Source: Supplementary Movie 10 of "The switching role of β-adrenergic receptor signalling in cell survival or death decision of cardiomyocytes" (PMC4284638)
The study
The authors combine a mathematical model with experiments on cultured ventricular heart muscle cells (cardiomyocytes) isolated from adult male rats. They ask how the strength of β-adrenergic receptor stimulation, given with the agonist isoproterenol, bears on whether the cells survive or die. In some experiments cells are challenged with a death inducer, H2O2 or ionomycin, and survival is judged from live-cell images.

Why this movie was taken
It is a close view of a cardiomyocyte treated with ionomycin (3.5 µM in the paper's assays), made to show cell morphology under this treatment; a companion movie does the same for H2O2. The caption mentions no isoproterenol here. Single panel, greyscale transmitted-light-type images without any fluorescent marker, from an automated microscope (IN Cell Analyzer 1000). One cell is central; parts of others lie at the edges. No clock or scale bar is visible. The interval for this movie is not stated: the methods give 10 min over 5 h for this assay, while captions of related movies give 5 min over 5 h.

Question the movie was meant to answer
What, if anything, happens to the shape and internal structure of a cardiomyocyte during ionomycin treatment?

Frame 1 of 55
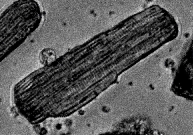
The central cell is an adult ventricular cardiomyocyte that still has its working architecture: it is a long rod with blunt, stepped ends and edges where it was once joined to neighbours. Its myofibrils run lengthwise in parallel bundles, probably with rows of mitochondria between them, and faint cross-striations in places mark sarcomeres in register. In such cells, known physiology is that a brief Ca²⁺ influx triggers release from the sarcoplasmic reticulum, myosin pulls on actin, and SERCA and the Na⁺/Ca²⁺ exchanger then clear the Ca²⁺ so the sarcomeres relengthen, with ATP powering both pumping and cross-bridge detachment.

Ionomycin challenges that balance by carrying Ca²⁺ across membranes, bypassing the channels. The test is whether the cell can keep its Ca²⁺ low and its ATP supplied, or whether overload locks the myofibrils into contracture and damages mitochondria and membrane.

For now, the extended rod and sharp, continuous outline argue against contracture or gross rupture, although the frame cannot tell us Ca²⁺ levels or how long the drug has been present. The round vesicle against its flank could be a membrane bleb or an adhering remnant of another cell. One neighbour is also rod-shaped, while a granular, irregular one below may already have been injured during isolation.

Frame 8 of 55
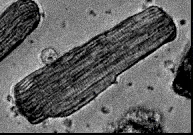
The central cardiomyocyte is still holding out against the ionophore: it has kept its length to within about 1%, its stepped ends and its parallel myofibrils, and its cross-striations keep their spacing. Sustained Ca²⁺ overload or ATP depletion would be expected to pull the sarcomeres into contracture, so SERCA, Na⁺/Ca²⁺ exchange and mitochondrial ATP supply are probably still coping with any added Ca²⁺ entry. A delayed ionomycin effect would look the same. The interval is unsettled: the clock on the companion ionomycin movie advances 10 min per image, which would make this about 70 min, while its caption says 5 min, which would make it 35.

The vesicle on its flank has not grown, although the granules inside keep changing position, as particles in fluid would. That makes an actively expanding bleb less likely and an adhering remnant more so.

The neighbours are less steady. The dark cell's pointed corner has become rounded and its lower edge has drawn up slightly, perhaps an early change of shape, and the granular cell below has moved further into view, more probably through loose attachment than contraction. Neither shows clear death.

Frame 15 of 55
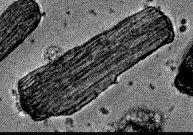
The central cardiomyocyte has begun to shorten, slowly and slightly. Both ends have drawn inward while the step on its lower flank stayed put, costing roughly 4% of its length, mostly in the second half of the interval. The shortening persists across consecutive frames taken minutes apart, so it is sustained, unlike a twitch that relaxes in under a second.

The sarcomeres themselves are shortening: the cross-striations have drawn about 2% closer together at mid-cell and about 4% closer near the flared end, so an end lifting off the dish cannot be the whole explanation. Probably ionomycin is raising resting Ca²⁺ enough to leave some cross-bridges active, with SERCA and Na⁺/Ca²⁺ exchange no longer fully compensating. ATP-depletion rigor is less likely, since in isolated myocytes it usually causes faster, far larger shortening. The broader dark rim at one end could mean a thicker edge or a focus change.

The myofibrils remain parallel and the outline continuous, so this is not hypercontracture or rupture. The vesicle has shifted toward mid-cell along with the flank, which suggests it is attached, but it has not enlarged.

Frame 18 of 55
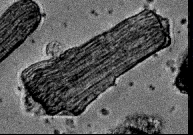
The cardiomyocyte has moved from mild shortening into contracture, but an uneven one. After little change at first, its contractile mass pulled back from both ends over the last two steps, with the largest retreat, nearly a tenth of cell length, along one side of the flared end. There the myofibrils have lost their parallel order and become wavy, probably because strongly shortening bundles buckle weaker neighbours. Further along the cell they are still straight.

The cell boundary has not followed fully. A clear pocket with a thin outer outline now caps one end, and granular material and a thin margin mark the other's former position. Probably the membrane is held by adhesion to the dish while the myofibrils retract. The broad rim noted earlier may have been this separation starting.

Sustained Ca²⁺ activation remains likely, with local ATP shortage possibly adding rigor. The rod-shaped neighbour stays extended, so tolerance differs between cells. Membrane rupture, and death, are not shown.

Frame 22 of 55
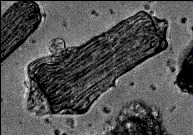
The cardiomyocyte's contracture is deepening as a slow creep rather than another abrupt collapse. Its contractile mass has retreated from both ends, costing roughly another 10% of its length, and has not relengthened at any step. The shortening is concentrated near the ends: internal features in the two outer thirds have by now drawn together by about 30%, those in the middle third by only about 10%, and the cross-striations still resolvable at mid-cell remain close to their resting spacing. Contracture is therefore starting at the ends and leaving the centre nearly extended, perhaps because Ca²⁺ rises or its clearance fails there first. High Ca²⁺ could keep those cross-bridges cycling, although a falling ATP supply that slows their detachment would look the same.

The wavy myofibrils at the flared end have largely straightened, and the core now ends in a cleaner front, so their waviness looks less like lasting disorder than buckling, relieved as weaker bundles shortened too. At one corner peripheral bundles bow outward as the core pulls away.

The boundary still lags at the flared tip, so granular material, perhaps cytoplasm with organelles, fills a widening pocket there, while a rounded compartment is clearer at the opposite end. This supports myofibrils detaching from an anchored membrane, but cannot show whether it is still sealed.

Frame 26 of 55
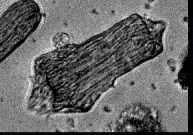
The cardiomyocyte's contracture continues as a steady creep: its contractile core has lost roughly another 11% of its length, retreating a little from both ends at each step with no relengthening. The outer thirds have now shortened by about 40% since the start but the middle third by only about 16%, so activation is still far stronger, or resistance weaker, toward the ends. Probably cross-bridges are being activated by Ca²⁺ that the cell cannot clear, or detach slowly as ATP runs low. A sudden cell-wide rigor, which usually collapses a myocyte within minutes, fits poorly.

The boundary yields in places. At the flared end, one corner has been drawn inward with the core while the opposite tip stays put, so the outline slants between them around a wider granular pocket. The narrower end's tip creeps inward too, by about half as much as the core front behind it, and the edge beside it bows inward. This supports point-like adhesions, one firm and one slipping, holding a membrane under pull from within. Bundles near the narrower end now curve, probably from uneven shortening, and the rounded compartment is less distinct.

The pockets do not balloon and the granular material stays, which is compatible with a sealed membrane without proving it. The neighbouring rod remains extended.

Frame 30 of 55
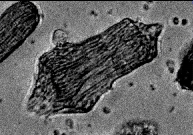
The cardiomyocyte keeps contracting without relengthening, and its myofibrillar core loses roughly another tenth of its length, drawn in from both ends in small steps. The middle third, slow until now, is catching up: its shortening since the start goes from about 16% to nearly 30%, so contracture is spreading inward from the ends. This fits Ca²⁺-activated cross-bridges that never switch off, perhaps detaching more slowly as ATP declines; the images cannot separate the two.

The core is also thrown out of register sideways. A slanting line has opened between the main mass and the lower-flank bundles. These bundles shorten almost as fast as the core, but their outer corner moves far less than the core's front, so the two are probably sliding past each other. At the narrower end, parallel striping has given way to coarse mottling and the rounded compartment has vanished, perhaps because bundles are buckling or over-contracting, although thickening could also blur them.

That end's tip keeps creeping inward, more slowly than the core, so its adhesion seems to be slipping, while the flared end's lower tip still holds. The outline remains continuous and the granular pocket does not balloon, so rupture is not shown. The neighbouring rod stays extended.

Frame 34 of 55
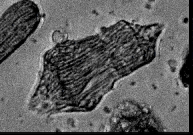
The cardiomyocyte is still contracting without relaxing, but somewhat more slowly: its myofibrillar core loses another 9-10% of its length in small steps, about three-quarters of the distance covered in the last interval. The outer thirds, already near half their starting length, hardly shorten now, while the middle third goes on shortening. Ca²⁺-activated cross-bridges remain the likely cause; the slowing could mean that end sarcomeres are nearing their limit, that internal resistance is growing, or that ATP is falling.

The core shows how it comes apart inside. The slanting line has opened into a pale lens-shaped gap beside the lower-flank bundles, whose striping still runs lengthwise, so core and flank are probably shearing further apart while both shorten. The core also bulges wider toward the flared end, as expected if its volume is conserved. At the narrower end it draws away from its tip and the pale granular pocket there enlarges; the tip itself slips inward only a little.

The outline remains continuous, without ballooning, so death is not shown. The neighbouring rod stays extended, its visible end drawing back only slightly. The granular cell below, almost out of view at the start, is back one step later where it lay before, as a loosely attached cell would be.

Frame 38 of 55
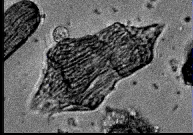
The cardiomyocyte's contracture has not stalled: the myofibrillar core gives up roughly another 8% of its length, from both ends and without relengthening, although the rate keeps falling. Most of the new shortening is in the middle third, which has now lost nearly as large a share as the ends, so the contracture that began at the ends has reached the whole core. Cross-bridge activity evidently continues, driven by uncleared Ca²⁺ with or without slowed detachment.

The load still falls on the anchors. The two terminal tips barely move, while the core's upper shoulder near the narrower end retreats furthest, and the membrane between that shoulder and its tip is drawn into a taut, concave edge. The lower-flank corner creeps inward a little as its bundles go on shortening with the core, and the lens-shaped gap beside them has not widened. The mottled mass next to it has a sharper border, perhaps marking over-contracted myofibrils.

The outline remains continuous, without ballooning. The visible end of the rod-shaped neighbour draws back slightly, though its bundles stay straight. The dark neighbour's corner has withdrawn steadily since early in the movie, which suggests that it too is shortening or sliding. The granular cell moves and partly leaves view.

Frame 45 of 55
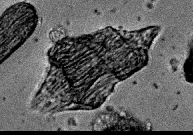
The cardiomyocyte is still contracting without relaxation, but clearly more slowly and mostly from one end. The myofibrillar core loses roughly another tenth of its length over seven steps, a per-step rate about 40% below the last interval. About 70% of this is at the narrower end; the front at the flared end edges in only a little, perhaps because strands still running lengthwise through its granular pocket resist further pull. These could be residual myofibrils or rows of organelles.

Most of the remaining shortening is in the middle third, which has now caught up with the ends. The narrower tip creeps inward, though less than the core's shoulder, so its adhesion is probably slipping gradually rather than failing. The lower-flank bundles shorten further as their corner creeps in and the step on that flank retreats toward it, and the core's border arches more sharply over them.

Central bundles remain parallel, and such gradual shortening still favours persistent Ca²⁺ activation, possibly with slowed cross-bridge detachment, over sudden rigor. The outline remains continuous without ballooning, so death is not shown. The neighbouring rod's end jumped back within a couple of frames and then held, with straight myofibrils, which points to displacement more than contracture.

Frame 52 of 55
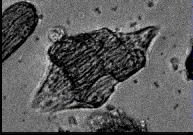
The cardiomyocyte is still in contracture, but its shortening is tapering: the myofibrillar core loses about 7-8% of its length over these seven steps, again without relengthening, and each step is smaller than in any earlier interval since contracture set in. Uncleared Ca²⁺ probably keeps cross-bridges active, while sarcomeres nearing their shortest length, growing internal resistance or falling ATP could each explain the slowing.

Nearly all of the loss is now at the narrower end, where the core's front still retreats and its membrane tip gives way further. The front at the flared end has stopped, and its tip still holds, which fits the idea that strands in that pocket, or the anchored membrane around it, resist more pull. The lower-flank corner scarcely moves, but the bundles between it and the step look shorter and more mottled, so they are over-contracting along with the core rather than tearing free.

Central bundles stay parallel and the outline stays continuous without ballooning, so the cell shows severe contracture but no rupture. The neighbouring rod shows no further retreat; the granular cell drifts up and back, as a loosely attached cell would.

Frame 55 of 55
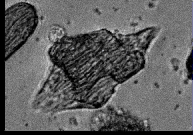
The cardiomyocyte ends the movie holding its contracture: the myofibrillar core shortens by only about 1% over these three steps, with at most a very slight retreat at the narrower-end shoulder, and never relengthens. The interval is too short to tell a true plateau from the slow creep seen before. Both membrane tips and the lower-flank corner hold, so pull and adhesion are probably close to balance.

Since the start the core has lost about 60% of its length, somewhat less along its lower side and more along its upper side, while its flared half has widened by about 40%. If sarcomeres began near the 1.8-1.9 µm typical of resting rat myocytes, they would now average well under 1 µm, less than the roughly 1.6 µm thick filaments, which would have to crumple or push past the Z-discs; striations are no longer resolvable to check this. Uncleared Ca²⁺ probably drove this hypercontracture, with falling ATP possibly helping to lock it.

Central bundles remain parallel, and the granular pockets neither empty nor balloon. The cell is severely remodelled, but rupture or death is not shown. The neighbouring rod's visible end has drawn back only slightly, so ionomycin tolerance may vary between cells.

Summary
An adult cardiomyocyte contracts when Ca²⁺ switches on cross-bridges and relengthens when SERCA and Na⁺/Ca²⁺ exchange remove it, with ATP powering both pumping and cross-bridge detachment. Ionomycin carries Ca²⁺ across membranes and can overwhelm this balance.

The cell kept its rod shape through frame 8, then shortened by about 4% by frame 15, with its striations drawing closer. In frames 17–18 its myofibrillar core pulled away from the membrane at the ends. It then crept inward ever more slowly without relengthening, the ends contracting first and the middle later, and barely changed after frame 52, having lost about 60% of its length. The flared tip held and the narrower one slipped, so the outline lost only about 15–20% from tip to tip and became drawn-out, with granular pockets. The interval is unsettled: the companion ionomycin movie, also 55 distinct images, carries a clock of 10 min per image, while its caption says 5 min. Shortening therefore began after roughly 70–140 min (or 35–70), and the movie spans 9 h (or 4.5).

Persistent Ca²⁺ activation, perhaps with falling ATP, probably drove this; neither was measured.

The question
The movie answers the question clearly for this cell's morphology. The cardiomyocyte went from an extended rod with parallel myofibrils (frame 1) to uneven contracture with buckled bundles and core–membrane separation (frame 18), then to a short, wide core between pointed, granular pockets (frames 30, 38, 55). Central bundles stayed parallel while those near the narrower end became mottled.

Causation and death are answered only partly. In the paper's companion ionomycin field, other cells also form a block-like core with pointed pockets after a delay while some stay rod-shaped; in the untreated field most rods stay extended but a few shorten. That supports ionomycin as the cause without proving it for this one cell, and the time of drug addition is unknown. The outline never visibly ruptured, but transmitted light cannot show whether the membrane was sealed or the cell viable.

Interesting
First, the contractile core separated from a membrane that stayed anchored at a few points (frames 17–55), and some companion cells did the same. This could mean that costameres or terminal membrane attachments fail before adhesion to the dish. I am confident of the separation, less so of the failing link. Membrane dye with vinculin and α-actinin staining, on weak and strong adhesive coatings, would test it.

Second, contracture spread from the ends inward: by frame 22 the outer thirds had shortened by about 30% and the middle third by 10%, and the middle caught up only by about frame 45. Ca²⁺ entry or ATP loss may begin at the ends, or the middle may resist more. Confidence in the pattern is fairly high, in the reason low. The lower-flank bundles, by contrast, shortened almost as much as the core while sliding out of register with it. Sarcomere-length mapping with Ca²⁺ imaging would test both.

Third, contracture was delayed and took hours, while the neighbouring rod's visible end drew back only slightly. In other work, rat myocytes given a Ca²⁺-raising venom phospholipase also hypercontracted after a lag that varied more than twofold between cells (PMC13705572), though abruptly. Here the delay could reflect gradual loss of Ca²⁺ clearance or ATP, with differing reserves between cells. Confidence in the mechanism is low. Imaging Ca²⁺, ATP, mitochondrial potential and a death dye in many cells, with vehicle controls and myosin inhibition, would test it.

